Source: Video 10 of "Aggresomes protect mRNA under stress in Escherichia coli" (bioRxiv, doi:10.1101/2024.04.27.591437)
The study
The authors use live-cell imaging, RNA sequencing and polymer modelling to study aggresomes, membraneless protein-rich condensates in E. coli under stresses that deplete ATP, and how they relate to the cell's mRNAs.

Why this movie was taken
It belongs to a set of three (Videos 9-11) following the transcripts dps, gmhA and gppA, one per movie, in living cells given sodium arsenite (2 mM in the matching still figure). By the order in the text this is probably gmhA, but the file does not say so. The mRNA carries eight copies of the Pepper RNA aptamer at its 3' end and is made visible by the dye HBC530, shown here in cyan. The strain background also carries HslU-mCherry, an aggresome marker, but no separate channel for it is seen in the frames provided. One panel, one cell; the yellow dashed line is a drawn outline of the cell. 10 frames; no clock or scale bar is printed, and the frame interval is not stated for this movie.

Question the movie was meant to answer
How is this mRNA distributed inside the cell during arsenite treatment, and does that distribution change or stay the same over time?

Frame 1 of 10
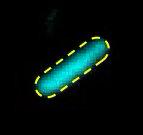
This E. coli cell has no nuclear envelope, so an mRNA shares one cytoplasm with the nucleoid, the ribosomes and the degradosome, and is normally translated and destroyed within minutes. The transcript followed here, probably gmhA (an enzyme of LPS heptose synthesis), carries eight Pepper aptamers at its 3' end. HBC530 lights up when Pepper binds it, so the signal reports where tagged RNA lies, though it could include 3' decay fragments and some background dye.

Arsenite attacks protein thiols, including the lipoamide cofactors that feed respiration, and ATP falls. In ATP-depleted E. coli, proteins are known to condense into aggresomes, often near the poles. The test is whether this mRNA joins such bodies or stays in the surrounding cytosol.

At this point the transcript is dispersed: signal runs from pole to pole with no compact focus and no gap where a nucleoid would exclude it. It is stronger through the middle and one half of the cell, fading toward the opposite pole. That gradient is shallow and could reflect uneven RNA or a slight tilt of the cell; dimmer edges are expected from a rounded cell's thinner margins. Aggresomes may already exist, since HslU is not shown and the time since arsenite addition is not given.

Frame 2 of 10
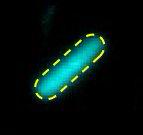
The transcript stays dispersed over this interval. Pepper signal still fills the cytoplasm from pole to pole, with no compact focus at either pole or midcell, so the cell shows no sign of gathering this mRNA into a condensate. The whole cell has shifted and turned slightly, which is movement of the cell or stage rather than RNA transport inside it.

The shallow gradient moved with the cell: the same half is still dimmer and the middle still strongest. A passing fluctuation is therefore less likely. Free mRNAs in E. coli usually spread along a cell within minutes, so if the frames are minutes apart, a lasting gradient would fit a tilted or unevenly thick cell better than a local burst of transcripts. The interval is unknown, so this remains a guess. Overall brightness is similar, giving no evidence yet of large net loss or accumulation of tagged RNA, although steady signal cannot separate stable RNA from balanced synthesis and decay.

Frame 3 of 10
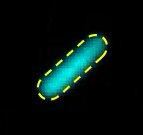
The cell still holds this mRNA dispersed, with no visible redistribution over this interval. Pepper signal remains continuous from pole to pole and highest through the middle, and its slight local unevenness is no stronger than image noise, so it does not count as a forming focus. The whole cell has drifted a little, carrying the same shallow gradient with it.

Neither pole shows a bright body, which argues against strong recruitment into an aggresome, and there is no clear dark hole that would mark a large body excluding the RNA. Aggresomes are typically only about 0.3 µm across [PMC13386906], so a small one that leaves the RNA out could be hidden by the cytoplasm above and below it.

If this is gmhA, its coding sequence is only about 0.6 kb. E. coli aggresomes are reported to enrich longer transcripts [PMC13386906], so short length is one possible reason this mRNA stays out. Length cannot be the whole rule: the study also reports arsenite-induced foci for some transcripts, and foci of nuoJ (about 0.55 kb) under another ATP-depleting stress, while gppA (about 1.5 kb) stays dispersed. One cell and one transcript cannot settle the cause.

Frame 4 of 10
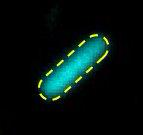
The cell keeps this mRNA dispersed, but the Pepper signal along the cell core is now about 4-5% weaker. Both halves dim by a similar fraction, so the lengthwise gradient is unchanged. The signal has not reappeared as a focus at either pole or at midcell, so the dimming gives no sign of RNA moving into an aggresome. The tiny brighter patch near midcell is no stronger than the surrounding noise.

The cell also looks slightly wider and its haze stronger, as when light spreads from a cell drifting out of focus, so focus is the simplest explanation. A modest loss of tagged RNA remains possible: falling ATP would be expected to slow new transcription, while RNase E can cut RNA without ATP. Yet ATP loss can also slow decay, because the degradosome's helicase RhlB needs ATP to unwind structured RNA. In fluoride-treated, ATP-depleted E. coli, two mRNAs with half-lives of about 3-5 minutes lasted more than 16 minutes [PMC10100675]. Only a continued decline at steady focus would begin to suggest turnover.

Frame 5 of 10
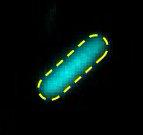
The transcript remains dispersed through the cytoplasm, and the dip in Pepper signal has neither deepened nor recovered: the cell stays about as dim as in the last frame, with the same lengthwise gradient. A plateau does not fit steady bleaching or decay without new synthesis, which would normally keep lowering the signal. One interval of unknown length cannot rule out a small loss followed by balance between synthesis and decay. The cell is also still about as blurred as before, so a lasting focus change explains the dip just as well.

The tiny midcell patch has not grown or sharpened, as expected if it was noise. A growing aggresome that captured this RNA should instead hold a compact focus from frame to frame while the surrounding cytoplasm dimmed. Neither is seen, so by mid-movie the tagged RNA shows no visible partitioning into a condensate. Whether the cell has formed aggresomes at all still cannot be judged without the HslU signal.

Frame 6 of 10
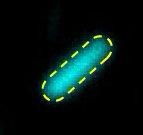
The cell still keeps this mRNA dispersed, even though the Pepper signal has risen by about 5% and regained its level from before the dip. The gain is broad and smooth, covering most of both halves and leaving the extreme poles little changed. It has no focus at midcell or either pole, so it is not the pattern expected if an aggresome were concentrating RNA from the surrounding cytoplasm. The lengthwise gradient persists as the whole cell shifts sideways.

More tagged transcript is one possible reading, but ATP loss would be expected to restrain transcription. Slower decay could let RNA build up, and more HBC530 entering the cell would also raise the signal. The cell also looks wider and the haze just outside it brightens, so a change in focus, illumination or display is at least as likely. The recovery argues against steady net loss of tagged RNA as the cause of the dip in the two frames before.

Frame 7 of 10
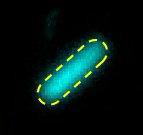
The cell again keeps this mRNA dispersed: Pepper signal runs unbroken to both poles, the core is as bright as before, and the brighter half keeps its lead of about a tenth. No compact body stays in place within the cell as it shifts again, so an aggresome still shows no visible capture of the transcript. This is a weaker test than usual, because the cell looks the widest and haziest so far, probably from defocus, and blur would hide a small or faint focus.

A faint, elongated neighbour, probably another cell that is dim or out of focus, is also clearer now. It has come and gone before, almost vanishing in frame 3, so its changes need not mean a change in its RNA. If haze and neighbour brightened together, a shared cause such as focus, illumination, display or HBC530 uptake is possible. The neighbour is too weak to settle this, or to show whether tagged RNA or dye loading differs between cells.

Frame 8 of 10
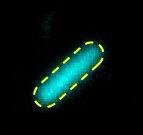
The cell still keeps this mRNA dispersed. Pepper signal fills the cytoplasm to both poles and is slightly stronger along the middle and brighter half, while the opposite pole stays dimmer. A small brighter patch near the brighter pole has a soft edge and barely exceeds the surrounding mottling. Its cytoplasm has not dimmed, as it should if an aggresome were drawing in much of the transcript, so only persistence in the next frames would make it a candidate focus.

The neighbour has faded while this cell held or gained signal, which weakens the shared illumination or dye-uptake explanation suggested in the last note. The haze around the cell has also shrunk, so this cell has probably come into better focus. Sharper focus should make a compact RNA body easier to see, and none is clear, which modestly strengthens the case that this transcript stays in the cytosol. The small gain is not good evidence of new transcription.

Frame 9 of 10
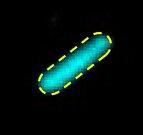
The cell still keeps this mRNA dispersed, and the candidate patch near the brighter pole has not sharpened: that end now holds broad, soft Pepper signal with no compact core. The cell is in much better focus, with narrow sides and little haze, so this is one of the best frames for seeing a condensate. An aggresome that had captured much of the transcript should now look tighter, so the patch was probably noise or a passing unevenness.

The opposite, usually dimmer pole looks fuller, with a small soft patch near its tip. Poles are where aggresomes often sit, but this patch is dimmer than midcell and the cytoplasm between has not been depleted, so it is at most weak, local unevenness.

The brighter half still leads, perhaps by a little less, while the cell has turned back by about 5 degrees to roughly its frame 1 orientation. Sharper focus could make the tip look fuller without moving any RNA, though some spreading toward that pole is not excluded. The core is at its brightest yet, with no sign of net transcript loss.

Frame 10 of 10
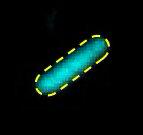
The cell ends the movie with this mRNA still dispersed. Pepper signal runs to both poles, and the soft patch at the usually dimmer pole has faded into mottling instead of sharpening, so it gives no sign of an aggresome capturing the transcript. That pole dims roughly in step with the rest of the cell, so there is little relative movement of RNA to explain.

The core is about 9% dimmer than one frame ago, the largest single drop in the movie. Focus is still sharp, so blur is not the obvious cause. The level is only about 4% below frame 1, which had similar focus and orientation, and near that of frames 4 and 5. One drop is not good evidence of mRNA decay.

Across ten frames no lasting focus forms and the cytoplasm is not depleted. In companion recordings of other transcripts (Videos 5 and 6), the signal collapses into polar bodies and the cytoplasm almost empties, a change that would be obvious here. For this transcript, arsenite stress alone does not visibly drive it into condensates over the time filmed. Without the HslU signal, the movie cannot show whether aggresomes formed and left this RNA out, or whether this cell made none.

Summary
E. coli makes, translates and degrades mRNA in one shared cytoplasm. Arsenite attacks protein thiols and is expected to lower ATP, and in ATP-depleted E. coli proteins are known to condense into aggresomes, often at the poles. Here HBC530 bound to Pepper reports where one tagged transcript, probably gmhA, lies. The frame interval and time since arsenite addition are not given, so times are frame numbers.

In frame 1 the transcript already spreads from pole to pole, and it stays dispersed through frame 10. One half of the cell is about a tenth brighter than the other almost throughout. The core dims by 4-5% at frame 4, stays low at 5, recovers at 6, rises slightly to its peak at 9 and drops about 9% at 10, ending about 4% below frame 1. The cell is blurriest at 6-7 and sharpest at 1, 9 and 10. Focus, illumination or display may explain much of the brightness change, although the last drop came at sharp focus. There is no evidence of large net RNA loss. Soft patches appear near the brighter pole (frame 8) and the dimmer pole (frame 9), but neither sharpens into a focus or visibly depletes the surrounding cytoplasm.

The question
The transcript is dispersed through the cytoplasm, and its distribution stays essentially the same. Every frame shows continuous signal to both poles and no compact focus. Frames 1, 9 and 10 are the best test because the cell is sharpest; 6 and 7 are the weakest. Frame 10 again has a soft, brighter area near the brighter pole, so weak local enrichment there cannot be excluded. A compact spot less than about 20-30% above its surroundings could also be missed.

The movie answers clearly for visible, large-scale distribution in this cell. Videos 5 and 6 of the same study show what strong recruitment looks like: the signal gathers into polar bodies and the cytoplasm almost empties. Videos 9 and 11, the other two of this set, show dispersed signal like this one. The movie answers only partly whether aggresomes exclude the RNA: HslU is not shown, small bodies could be hidden, and there is no pre-arsenite frame. One cell cannot show how general the pattern is.

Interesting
1. The tagged RNA shows no gap where the nucleoid should lie. In rapidly growing E. coli, polysomes are largely kept out of the nucleoid, while free ribosomal subunits mix with it [PMC4488752]; this RNA could be ribosome-free and able to enter it. Confidence is low, because blur, decay fragments or unbound dye could fill a gap. A DNA stain, an untagged control and single-molecule FISH against the coding region would test it.

2. The signal persists without clear decline, although ATP loss should limit transcription. The mRNA may be stabilised: in fluoride-treated, ATP-depleted E. coli, two mRNAs with half-lives of about 3-5 minutes lasted more than 16 minutes [PMC10100675]. Synthesis may instead continue. Confidence is low without a time scale. Rifampicin followed by RT-qPCR, with and without arsenite, would measure decay.

3. Length alone does not explain which mRNAs stay out. Aggresomes are reported to enrich longer transcripts [PMC13386906], yet this study reports foci for nuoJ (about 0.55 kb) under another ATP-depleting stress and none for gppA (about 1.5 kb) under arsenite. Sequence, structure, ribosome load or abundance may also matter. Lengthening and shortening one tagged transcript would test it.

4. One half of the cell stays brighter as the cell moves and focus changes. Neither half is consistently blurrier, so tilt is possible but not supported; uneven illumination or thickness, or RNA enriched in one half, are alternatives. Confidence is low. Z-stacks with a uniform cytosolic marker and a labelled gene locus would separate these.

